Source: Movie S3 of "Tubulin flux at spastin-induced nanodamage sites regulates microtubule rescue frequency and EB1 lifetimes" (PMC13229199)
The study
The authors use purified proteins and TIRF microscopy, plus some cell experiments, to ask how spastin, an ATP-driven enzyme known from earlier work to pull tubulin subunits out of microtubules, affects the microtubule lattice, and whether soluble tubulin can enter the places where subunits were removed.

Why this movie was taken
It is one of a set comparing soluble tubulin carrying GDP or GTP, at 7 or 12 µM. No cells are present. GDP-microtubule extensions were grown from GMPCPP seeds and capped with GMPCPP-tubulin to suppress end dynamics. Fluorescent soluble GDP-tubulin (7 µM) was perfused first, then the same tubulin with 10 nM spastin. Left panel: GDP-microtubule extensions, in grey. Middle: soluble GDP-tubulin, in grey. Right: merge, extensions magenta and soluble tubulin cyan. Seeds and caps are not labelled separately. Scale bar 10 µm. A clock in seconds is printed in later frames and reads 60.0 s in the last; the first frame has none.

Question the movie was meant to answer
Does soluble GDP-tubulin at 7 µM join microtubules exposed to spastin, and if so where, and what happens to the microtubules over time?

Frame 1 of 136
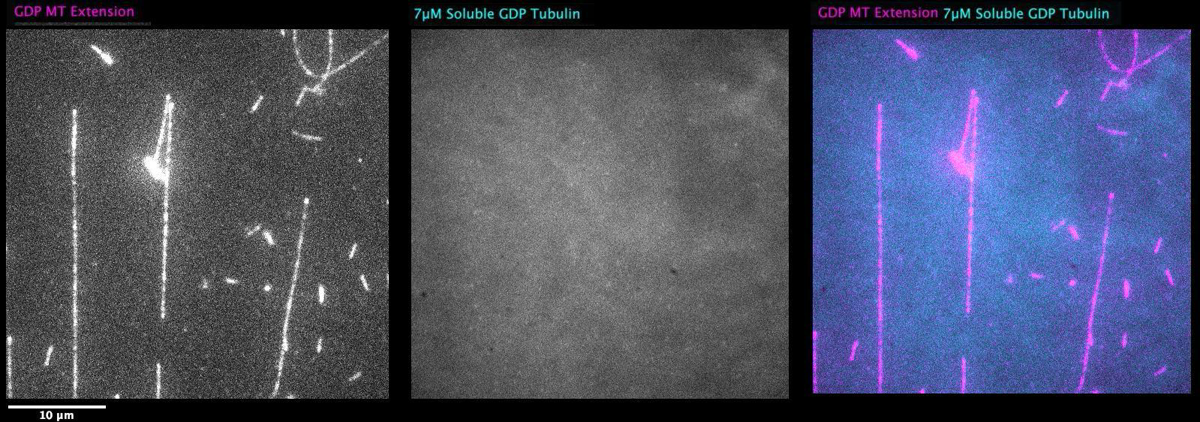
These are microtubules rebuilt from purified tubulin: hollow tubes, usually of 13 or so protofilaments, made of αβ-tubulin dimers. In the extensions, tubulin has hydrolysed its GTP, leaving a strained GDP lattice that would normally shrink from an exposed end. The GMPCPP seeds and caps resist this, so any loss within the shaft should come mainly from lattice damage. Spastin, known from other work to assemble into ATP-driven hexamers that grip tubulin's C-terminal tails and pull dimers out, will supply that damage. The experiment asks whether soluble GDP-tubulin, which polymerises poorly at ends, can nonetheless enter the gaps, or whether the gaps grow until the tube breaks.

At this point the lattices look intact. Several long extensions run 20 µm or more without a clear break, some curve or cross, and a few meet in a bright clump. Their speckled intensity probably reflects uneven incorporation of labelled dimers rather than holes. The short rods may be seeds with little extension, but they cannot be identified for certain. Soluble GDP-tubulin forms only a diffuse haze, with no filament traced out, so it shows no detectable incorporation into shafts or ends. No clock is shown. The film's order presents this as the tubulin-only period, but one picture gives a starting state and cannot show how stable these microtubules are without spastin.

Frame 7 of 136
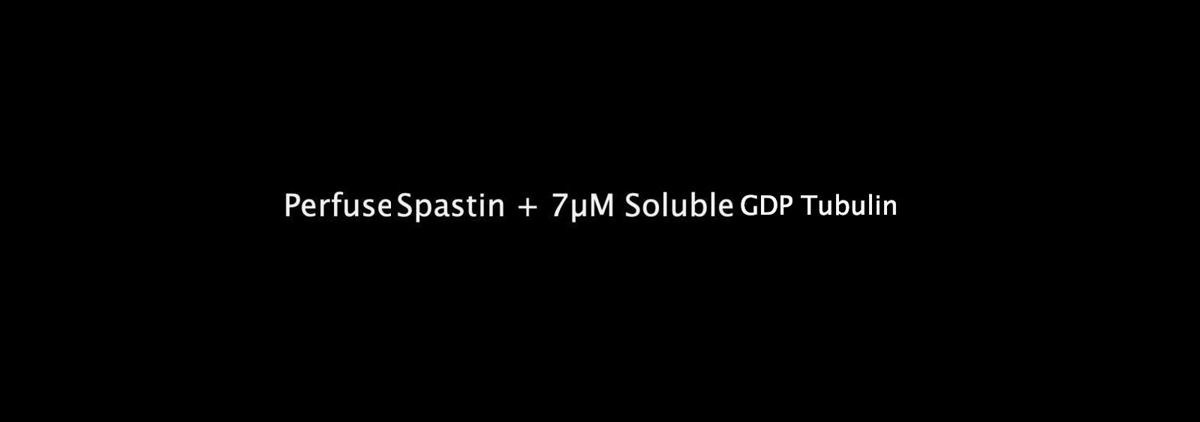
Spastin now joins the tubulin already bathing the microtubules: the title card announces perfusion of spastin with the same 7 µM GDP-tubulin. The order of the film places the opening view before spastin, but that view was a single held picture, in which nothing moved. It therefore says nothing about how steady these microtubules are in tubulin alone. No microtubules are visible here, so nothing can be said yet about damage or incorporation.

Because the tubulin is held constant, the added enzyme is the main new variable, although exchange of solution could itself tug on loosely tethered filaments. In other work, spastin needs ATP and must assemble on the lattice before it extracts dimers, so a delay before visible damage would be unsurprising at 10 nM. If GDP-tubulin enters the gaps, its signal should rise in patches along the shafts; if removal outpaces entry, the extensions should dim locally and then break. Both could happen together, and gaps of only a few dimers would probably be too small to see.

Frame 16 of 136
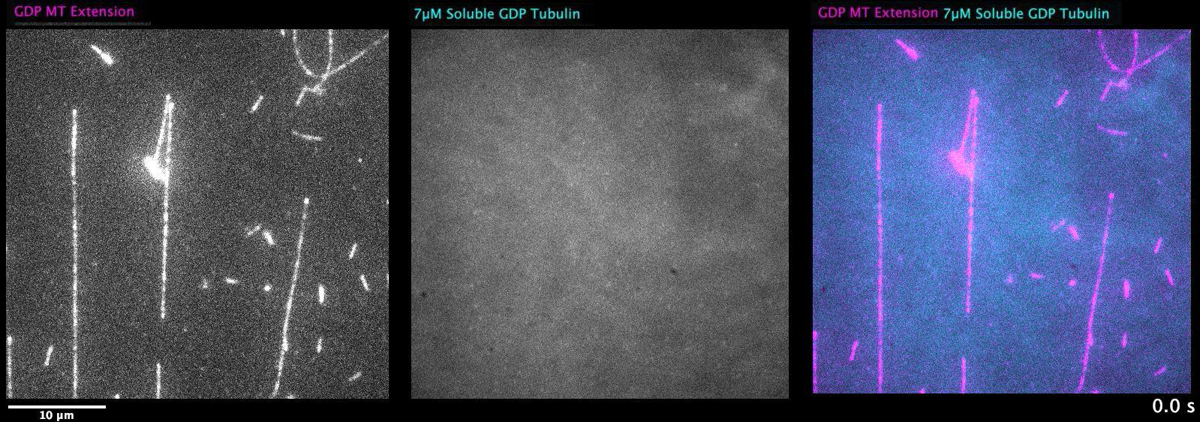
Spastin has only just reached the microtubules, and their lattices still hold: as the clock starts at 0.0 s, the long extensions remain continuous along most of their length. Any dimers already pulled out are too few to see. This picture is identical to the opening one, down to the noise, so the film offers a single starting state rather than a before-and-after pair. Whether the beaded intensity is entirely uneven labelling or partly early damage therefore cannot be decided here; only later dimming or a new gap would count as damage.

Soluble GDP-tubulin remains an uneven haze, tracing no shaft or end. Even the dense microtubule clump, the strongest extension signal, has no clear counterpart, which argues against strong bleed-through or nonspecific sticking there. A weak signal from a few dimers could still be lost in the free-tubulin background.

Below the central extension, a gap of roughly 5 µm separates it from a collinear filament. It is already there in this first picture, so it could be two microtubules aligned by flow or an earlier break, and I would not credit it to spastin.

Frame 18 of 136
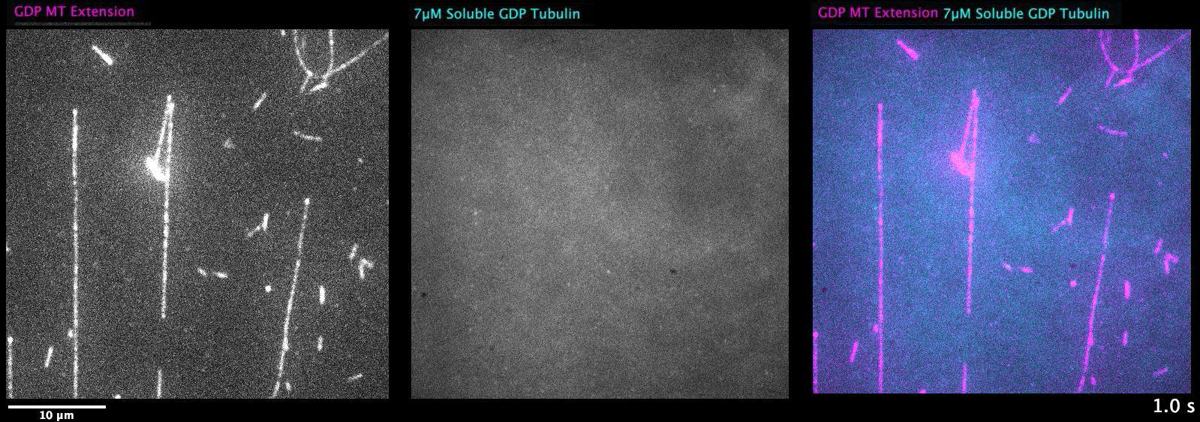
The long extensions survive this first second of recording with no new gap or lasting dimming, so spastin has not yet removed enough dimers to show. That fits slow initial damage at 10 nM, though a loss of a few dimers would be hidden by the beaded labelling.

What moves is the loosely held material. One short filament of the central pair swings through a large angle while staying near its neighbour, the free ends of the looped microtubules shift, and short rods appear or move elsewhere in the field. Thermal motion, perhaps with residual flow, probably explains this: a rod held at one point can pivot, whereas the long extensions are presumably tethered at several. The newly seen rods are unlikely to be severed pieces, because no long extension has lost a matching segment.

Soluble GDP-tubulin still outlines no shaft or end. A few faint specks stand out from the haze, but they do not mark the extensions and cannot count as incorporation.

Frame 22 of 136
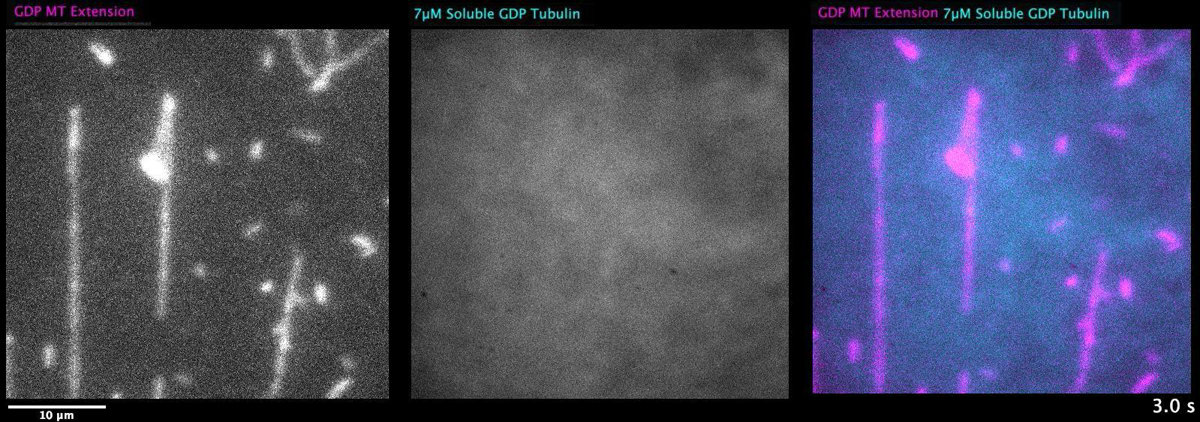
The first clear loss of lattice appears in the rightmost long extension: it keeps its full length to 1.5 s, then by 2.0 s its upper 5 µm or so is gone, leaving a dim, bent tip that does not visibly shrink further by 2.5 s. A small spot remains briefly near the former end, possibly a remnant of stable GMPCPP-tubulin, so the shaft between may have broken away or depolymerised.

Ordinary end shrinkage, below about 1 µm/s in most other assays, seems too slow. Spastin cutting the shaft and releasing a piece could explain the jump, but so could an untethered segment lifting out of the TIRF field; no matching fragment is seen.

The other long extensions persist. Defocus at 3.0 s broadens everything, so their thicker shafts are not growth. Soluble GDP-tubulin still traces no shaft, nor the new tip, so no repair is detectable.

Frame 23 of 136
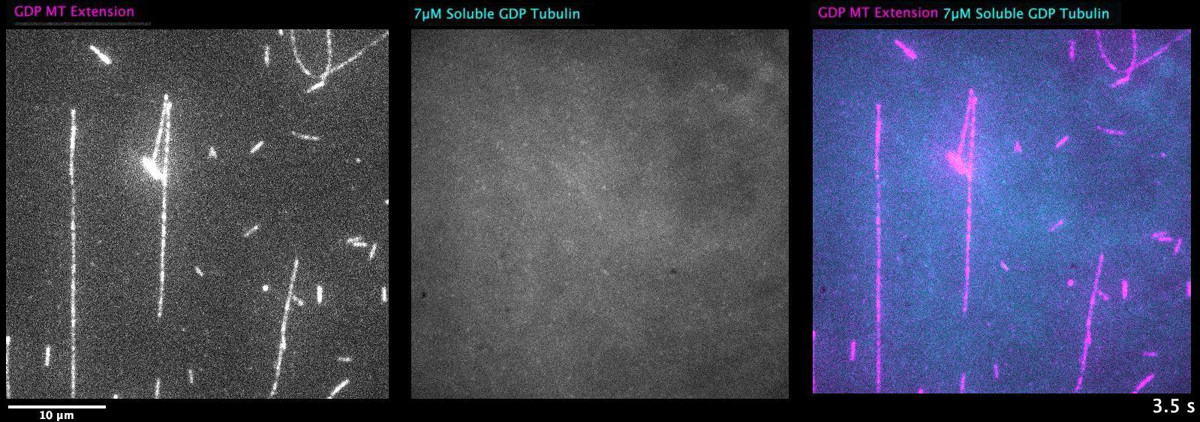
Spastin's damage to the right extension has now taken a second bite. With focus recovered, the dim, bent tip seen at 2.0 and 2.5 s, somewhat over 1 µm long, is gone, and the shaft ends about where that tip had joined it. The remaining end lies straight. The bend was therefore probably a weakened or frayed stretch that then broke or peeled away, rather than a harmless thermal swing of an untethered end. Ordinary shrinkage of an uncapped GDP end, typically a few tenths of a micrometre per second in other assays, could account for only part of the loss since 2.5 s, and the blur at 3.0 s hides how it happened. The 5 µm lost earlier has not returned now that focus is sharp, which makes a brief excursion out of the TIRF field less likely, though not a lasting detachment.

The left and central extensions keep their length and show no new break, which confirms that their thickening at 3.0 s was optical. Any dimers spastin has removed there leave gaps too small to separate from the beaded labelling.

Soluble GDP-tubulin shows faint specks in the haze, but none line up along a shaft or mark the new tip, so incorporation remains undetectable.

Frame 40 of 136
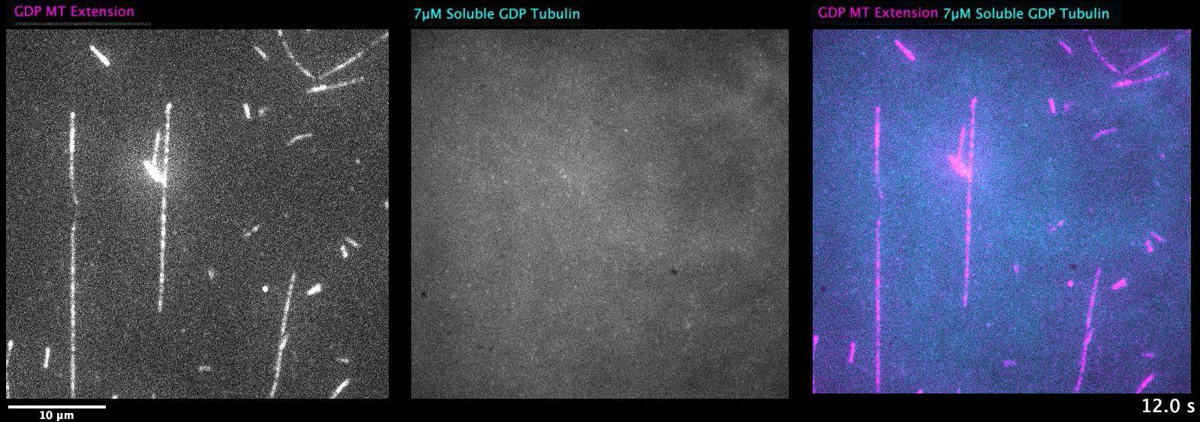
Spastin has now probably cut through a shaft: the left extension is still joined at 11.5 s, but by 12.0 s it has a gap of 1 to 2 µm far from either end, and the dim edge of the upper piece bends aside. Both flanking pieces stay in place and in focus, so lift-off cannot easily explain it. The wall gives a brief warning: this dim stretch bows sideways at 11.0 and 11.5 s and fades slightly, while the flanking shaft stays straight and bright. A tube that bends so locally has probably already lost dimers. In other work, laser-damaged microtubules that bent by more than 10° in tubulin alone usually broke (PMC7280784). The exposed GDP ends may then have widened the gap.

The shorter filament of the central pair shrinks from its tip toward the clump, losing roughly 3 µm between 7.5 and 12.0 s. That 0.6 to 0.7 µm/s retreat resembles depolymerisation after cap loss. The right extension loses perhaps 1 µm, at a steady 0.2 µm/s.

The looped microtubules open and swing apart, through a cut or merely a released contact. Soluble GDP-tubulin marks neither the break nor the shrinking tips, so any entry is undetectable and is not preventing failure here.

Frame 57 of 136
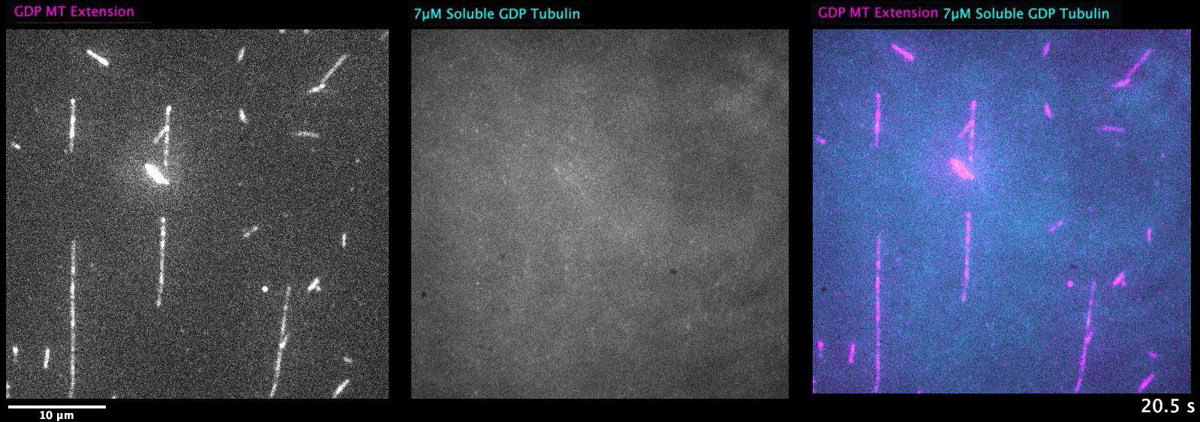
Spastin severs a second shaft, and the cuts now turn into wholesale loss of lattice. The central extension is still continuous at 13.5 s but broken beside the clump at 15.0 s; its gap then widens to roughly 5 µm.

In the left extension, the earlier gap grows from about 1 to 2 µm to 9 µm. The piece above it loses about 0.8 µm/s until 15.5 s, then only about 0.2 µm/s, and slides about 1 µm away from the gap. The piece below folds at a sharp hinge, to a right angle by 14.5 s; the arm beyond, over 1 µm long, dwindles away by 20.5 s while the straight shaft retreats slowly. Both pieces lose about 3 µm after 12.5 s, so the two new ends do not differ by a fixed rate, as polarity alone might predict. Uncapped GDP lattice probably depolymerises here, with weakened stretches failing faster and spastin perhaps still extracting dimers.

Two arms of the looped group disappear by 15.0 s while a brighter rod at their base stays, as expected of a GMPCPP seed. The shorter central filament leaves the clump, pivots, and shortens.

From about 16 s, soluble GDP-tubulin very faintly follows the right extension and the lowest few micrometres of the left one, by roughly 5% of the haze and clear only when several moments are combined. No break or retreating end is marked, and no gap closes.

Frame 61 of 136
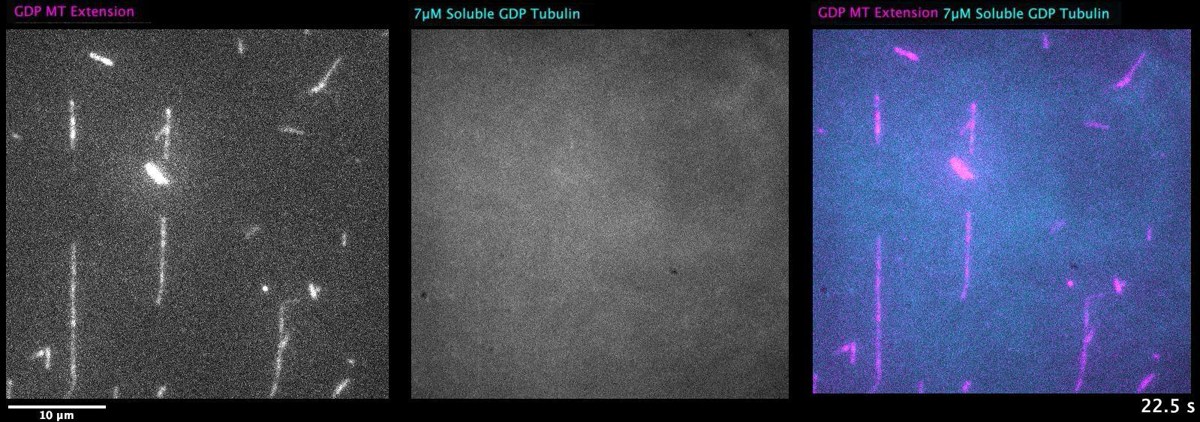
Spastin has probably left the right extension with a hinge. Its upper 2 µm or so is nearly straight at 20.5 s, then swings sideways at 22.0 s and is still sharply kinked at 22.5 s. An intact microtubule is far too stiff for thermal forces to bend it within a micrometre, so many protofilaments there have probably lost dimers while a few still hold. A severed piece lingering beside the shaft, or a loose filament crossing it, could look similar.

Elsewhere the cut ends keep losing lattice, but modestly. The lower edge of the left gap retreats only about 0.2 to 0.3 µm, and the shorter central filament loses a little more beside the clump. The cut edge of the long central piece holds still. One short rod vanishes abruptly at 22.0 s, which suggests detachment rather than shrinkage.

Soluble GDP-tubulin marks neither the kink nor the cut ends, but it still lies faintly along the right shaft below the kink, about 5 to 6% above the haze. Equally bright short rods carry no such signal, so bleed-through is unlikely; dimers entering small gaps, or sticking to damaged lattice, could both explain it.

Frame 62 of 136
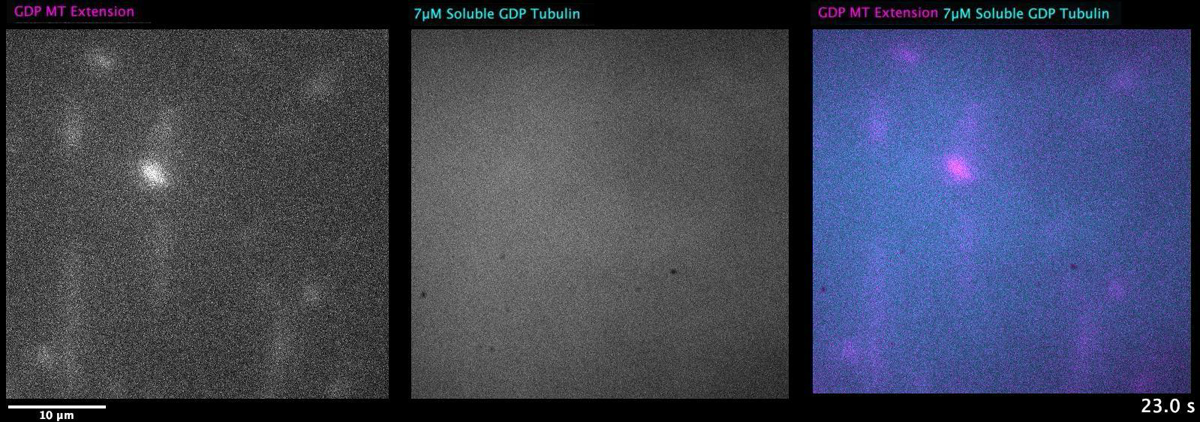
The microtubules have probably not changed measurably in this half second: the abrupt fading is a focus loss, not mass disassembly. Every labelled structure blurs at once, including the dense clump and the short rods likely to contain stable GMPCPP-tubulin, whereas spastin damage has so far come site by site and cut ends have retreated only about 0.1 to 0.35 µm per half second.

The broadened remnants of the left, central and right extensions still lie where they were, and the wide gaps in the left and central ones persist, so those cuts have not closed. Smaller changes are hidden: I cannot tell whether the kinked tip of the right extension is still attached, and the faintest rods may only have dropped below the background.

Soluble GDP-tubulin remains a haze with no filament in it, but at this focus a weak patch of incorporation could be missed, so this moment adds nothing for or against repair.

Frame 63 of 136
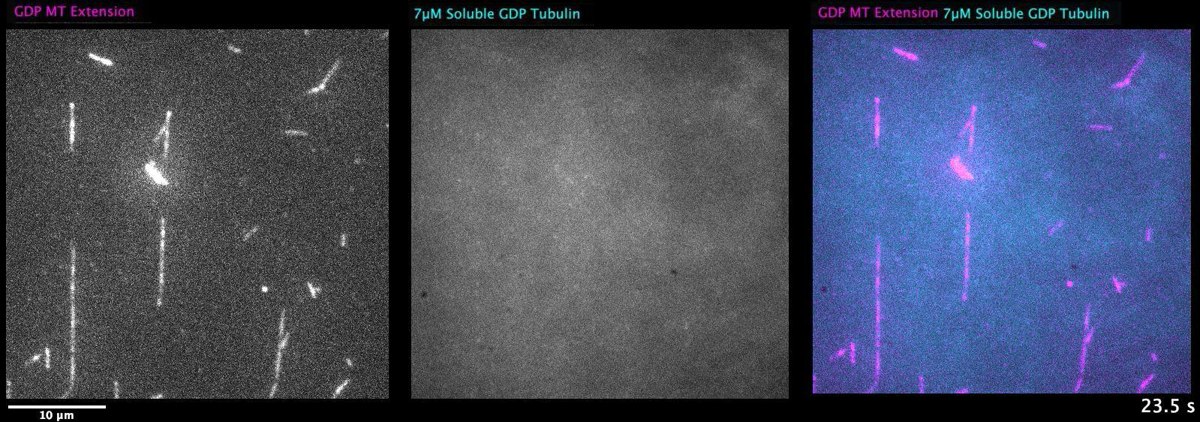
Spastin has probably completed the cut at the right extension's hinge. The folded arm of 22.0 and 22.5 s is missing now that focus is back, and the shaft ends near or slightly below the former fold, some 2 µm shorter than at 20.5 s. The sharp fold therefore did precede a break, which favours a half-dismantled wall over a loose filament crossing the shaft, although the blur hides the moment of parting. The short spur that remains on this shaft lies about 3 µm farther down; it was there before the fold and is probably a second small filament alongside.

The other survivors come through with their lattices in place, so the fading at 23.0 s was indeed focus loss rather than disassembly. The left extension is still split by a gap of roughly 9 µm, and the lower central piece still ends several micrometres from its former partner. Neither gap has visibly closed, and any further retreat since 22.5 s is too small to judge across the blur.

Soluble GDP-tubulin is a mottled haze with no spot at a cut end. A trace remains along the right shaft at the limit of detection, as before the blur, so a few dimers may be held there without rescuing the hinge.

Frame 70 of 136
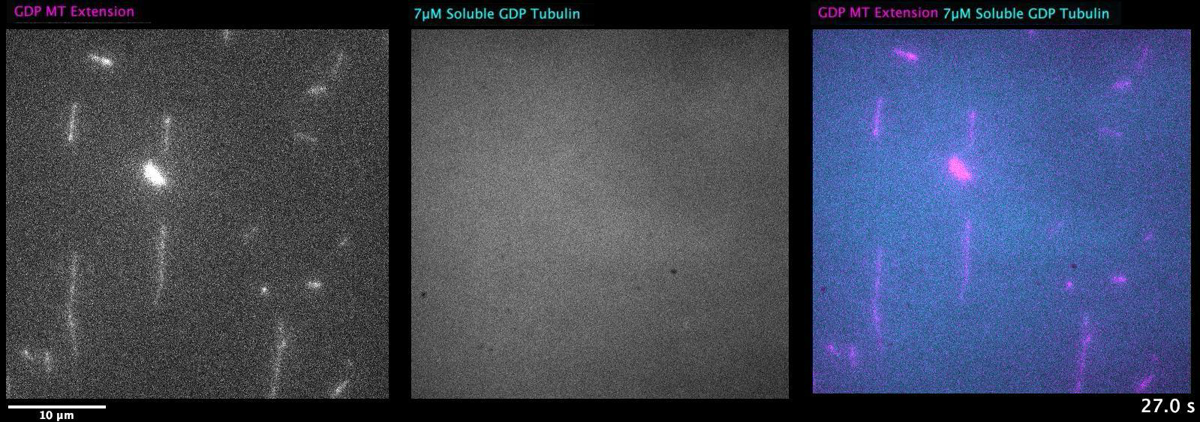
Spastin has probably cut the lower left extension again, near its far end. The shaft is straight at 24.5 s, with a bent foot at the edge of the field. By 25.5 s the foot has gone and the shaft bows, ending in a curved tail, as a microtubule should once a tether point is lost. About 2 µm of tail is then missing by 26.0 s, too abrupt for ordinary shrinkage. A short fragment beside the tip at 26.5 s could be the released tail, but a loose rod drifting below makes its identity uncertain.

Meanwhile this piece's upper end retreats about 1 µm by 26.5 s. The lower central piece loses even less. The shorter central filament, down to about 1 µm, swings free around the top of its neighbour.

In the upper right pair, two joined filaments come apart around 26.0 s, through a cut or a released contact. The dimming at 27.0 s is focus loss.

Soluble GDP-tubulin had lain faintly, about 4 to 5% above the haze, along the stretch that became this tail. If those were repaired sites, they did not save it: the signal goes with the lattice. It marks no cut end, and cutting and end loss continue.

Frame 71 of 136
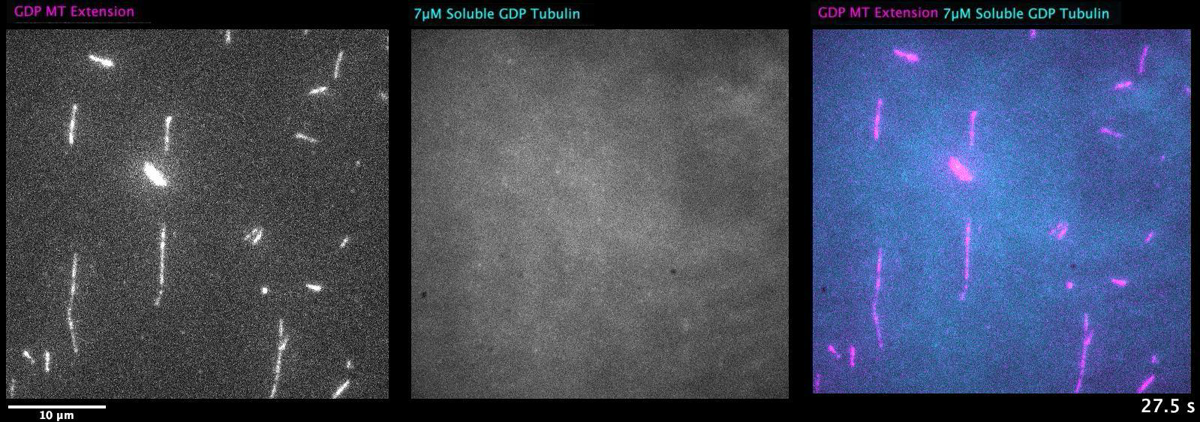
The surviving lattices are all still there once focus returns, apart from the short filament that had been swinging above the central stub, so the dimming at 27.0 s was not disassembly, and this half second brings no clear new cut. The left gap is now about 11 µm wide, wider than in the earlier notes, as expected if its exposed GDP ends have kept shrinking. Any retreat within this interval is at most a few tenths of a micrometre, too little to separate from the refocusing.

The lower left piece now bends sharply partway down instead of bowing smoothly, and the lower central piece has a dim, beaded and slightly hooked far end. Partial loss of protofilaments could soften both places, but an untethered tail or uneven labelling could look the same, so these are only candidate damage sites. The two filaments that separated at upper right remain apart, so their parting was not a brief flicker.

Soluble GDP-tubulin, also refocused, gives no signal at the bends or cut ends. It still faintly follows the right extension, about 6 to 7% above the haze, so a little tubulin is probably held on that shaft.

